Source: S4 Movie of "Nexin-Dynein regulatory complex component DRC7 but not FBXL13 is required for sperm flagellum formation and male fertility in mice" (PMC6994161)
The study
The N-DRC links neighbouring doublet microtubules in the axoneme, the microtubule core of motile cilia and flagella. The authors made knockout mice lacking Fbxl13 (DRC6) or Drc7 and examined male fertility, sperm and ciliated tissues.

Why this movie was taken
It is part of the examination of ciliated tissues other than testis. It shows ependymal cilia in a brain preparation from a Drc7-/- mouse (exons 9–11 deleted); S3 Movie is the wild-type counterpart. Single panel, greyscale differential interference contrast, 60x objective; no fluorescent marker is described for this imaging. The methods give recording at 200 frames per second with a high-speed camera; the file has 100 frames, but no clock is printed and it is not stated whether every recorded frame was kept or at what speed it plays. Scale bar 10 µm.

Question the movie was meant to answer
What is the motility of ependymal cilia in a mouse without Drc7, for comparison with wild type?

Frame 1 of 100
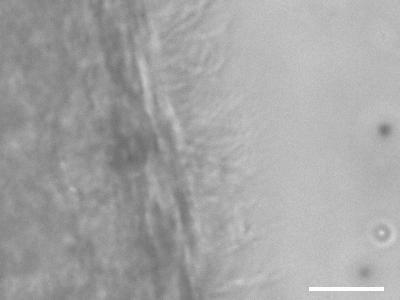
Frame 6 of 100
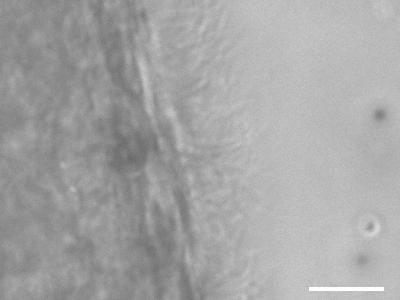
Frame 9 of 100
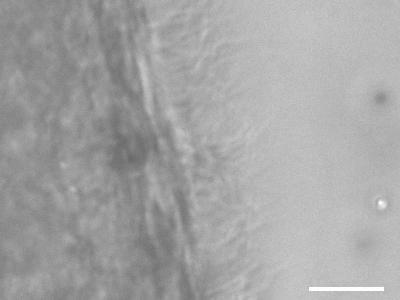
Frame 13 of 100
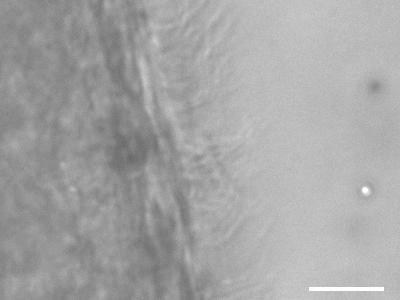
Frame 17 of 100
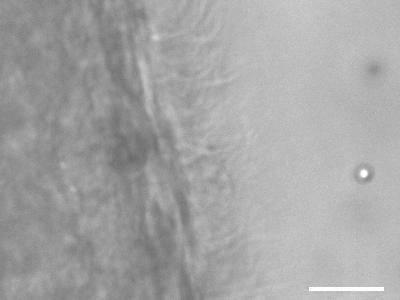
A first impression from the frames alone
Every tracked particle passes through focus in the same order, so the flow probably has a steady component out of the image plane. Seen: five particles arrive upstream at different times and go through the same image sequence. A pale ring gains a dark centre, becomes a bright spot, then a bright spot with a dark halo, then half bright and half dark, then dark. The first particle is brightest near frames 15-17, the next near 49-51, two near 63-71 and the last near 82-85. Two particles already dark at frame 1 only blur further, as if later in the same sequence. None clearly runs it backwards. The notes suggested shared motion in depth or slight focal drift. Monotonic drift could give this order to particles at different depths, but it would have to span several particle transits while the tissue beneath keeps its texture and sharpness. Inference: fluid crosses the focal plane in one direction as it runs along the wall, so the driving direction is oblique to the image. The hooks, loops and apparent wave directions would then be projections of a tilted beat, and in-plane speed would underestimate true speed.

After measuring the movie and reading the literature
Drifting particles cross focus one way past cilia
In one movie of brain cilia from a mouse without Drc7, all five clearly visible drifting particles cross the microscope's focal plane in the same direction, while in the one wild-type movie seven of eight tracked particles go the other way and one turns back, so the flow is slanted to the picture in both, for a reason these two movies cannot decide.

Two things cannot be tested here: what makes the flow slant, and how many micrometres of depth the particles cross. There is no focus calibration and one movie per genotype.

What is seen is firm. In the Drc7-/- movie, 5 of 5 resolvable particles carried along the ventricle wall go from ring to bright spot to dark disc. Frames matched freely to another particle's library advance with time in all five (rank correlation 0.92-0.999; P5 only from frame 62). Four fainter or already dark particles fit part of the order, and one blur could not be ordered. Small backward matches occur in P1 and P5 only at the dark, saturated end on one library.

This is not the microscope moving. Tissue contrast changes by under 1%, and early and late tissue correlate at 0.993-0.994. P4 and P5 share an apparent depth at frame 66 but have separated by frames 74-84. A simulated high-index sphere gives the bright-to-dark order, with stages about 4.5-8.5 um apart, though its far rings are only a rough match. With 10-14 um travelled along the wall, slope is very roughly 20-40 degrees.

The wild-type movie shows focus crossing in the opposite order in 7 of 8 tracked particles by eye. Matching within that movie is strong for A, B, F and D, weaker for E, not significant for I, and inconsistent for C. H goes forward, then back near the cilia. A particle of lower index than the medium would reverse the image order, so I checked DIC shear: bright and dark sides point nearly the same way in both movies (-136 to -141 and -145 to -158 degrees). A true reversal of direction is therefore likely, but not certain while DIC settings are unknown.

Opposite signs argue against settling and give no reason to invoke the mutation, though a genotype effect cannot be tested. How each tissue piece lay is the simplest cause; local flow direction, a sloping wall and edge recirculation cannot be separated. That the cilia's hooks and loops are projections of a tilted beat is untested, so the first reader's inference is only partly supported.

The paper says only that ependymal motility was not impaired, and its figures S3, S5 and S6 plot no motility or flow. Local changes of ependymal flow direction are known (PMC11870595), as is depth from defocus rings (PMC4557086). What is left is a modest caution about comparing these two movies by eye.

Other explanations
1. Focus or stage drift: rejected for S4 (tissue unchanged; P4 and P5 separate). <2%. S3 tissue is also stable (first-last correlation 0.991 and 0.981).
2. Particle rotation or asymmetry: unlikely for S4. Smooth ring contraction recurs in five particles, and the half/half stage keeps one shear angle, -136 to -141 deg, as DIC shear would. ~2%. Wild-type particles look less round, so less secure there.
3. Sedimentation or buoyancy: unlikely; opposite order in 7 of 8 wild-type particles, and several um in about 0.1 s is too fast for um-sized debris (established knowledge, assuming 200 fps). ~3%.
4. Opposite index sign in the two movies, making the wild-type reversal only apparent: low index does flip the order, but shear polarity agrees. DIC bias settings are unknown. ~12%; does not affect the S4 claim.
5. Edge recirculation or sloping wall rather than tilted beat: not separable, about equal.
6. Effect of losing Drc7: no evidence for it, but n=1 movie per genotype means it cannot be tested. ~3%.

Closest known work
Nearest: PMC11870595 (passages opened): beads over mouse lateral-ventricle wall follow local microflows with abruptly changing direction. Same: cilia-driven flow direction varies locally. Differs: bead trajectories reported in plane; no depth in the passages found. Left as new: only that the depth component is visible in these two edge-on movies, with opposite sign.
PMC4557086 (passages opened): defocus rings give 3D particle position after calibration; same principle, fluorescent beads in a microchannel.
PMC3555703 (passages opened): slice-edge ependymal cilia viewed beating toward the observer, slight sideways deviation; no particle depth.
PMC10924229 (passages opened): microbead migration on ventricle wall, speed only.
PMC7817014 (passages opened): similar high-speed ependymal movies, no depth.
PMC10442439 (passages opened): 2 um beads in flowing medium at set heights.
PMC6197291 (abstract only): beads on single tracheal cilia tracked in 3D.

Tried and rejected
Coupling of depth steps to in-plane pulses: inconsistent (zero-lag correlation about -0.5 to +0.6); not claimed.
Wild-type particles on the S4 radial library: failed, nearly all collapse on frames 44-45. Cross-movie order therefore rests on strips, within-movie matching and shear polarity.
Wild-type B on C: rho 0.11. I: rho 0.59, p=0.1; its central contrast does fall (rho -0.68, p=0.03). C central contrast shows no trend (0.38, p=0.2).
H runs backwards at frames 67-78 (rho -0.80), possibly confused with another particle near the tips.
Tracker merged C onto D; affected frames cut.
P0 and P2 library matches meaningless.
Simulation reproduces the far rings only roughly, and at condenser aperture 0.5 or index 1.59 departs more, so depth in um is approximate.

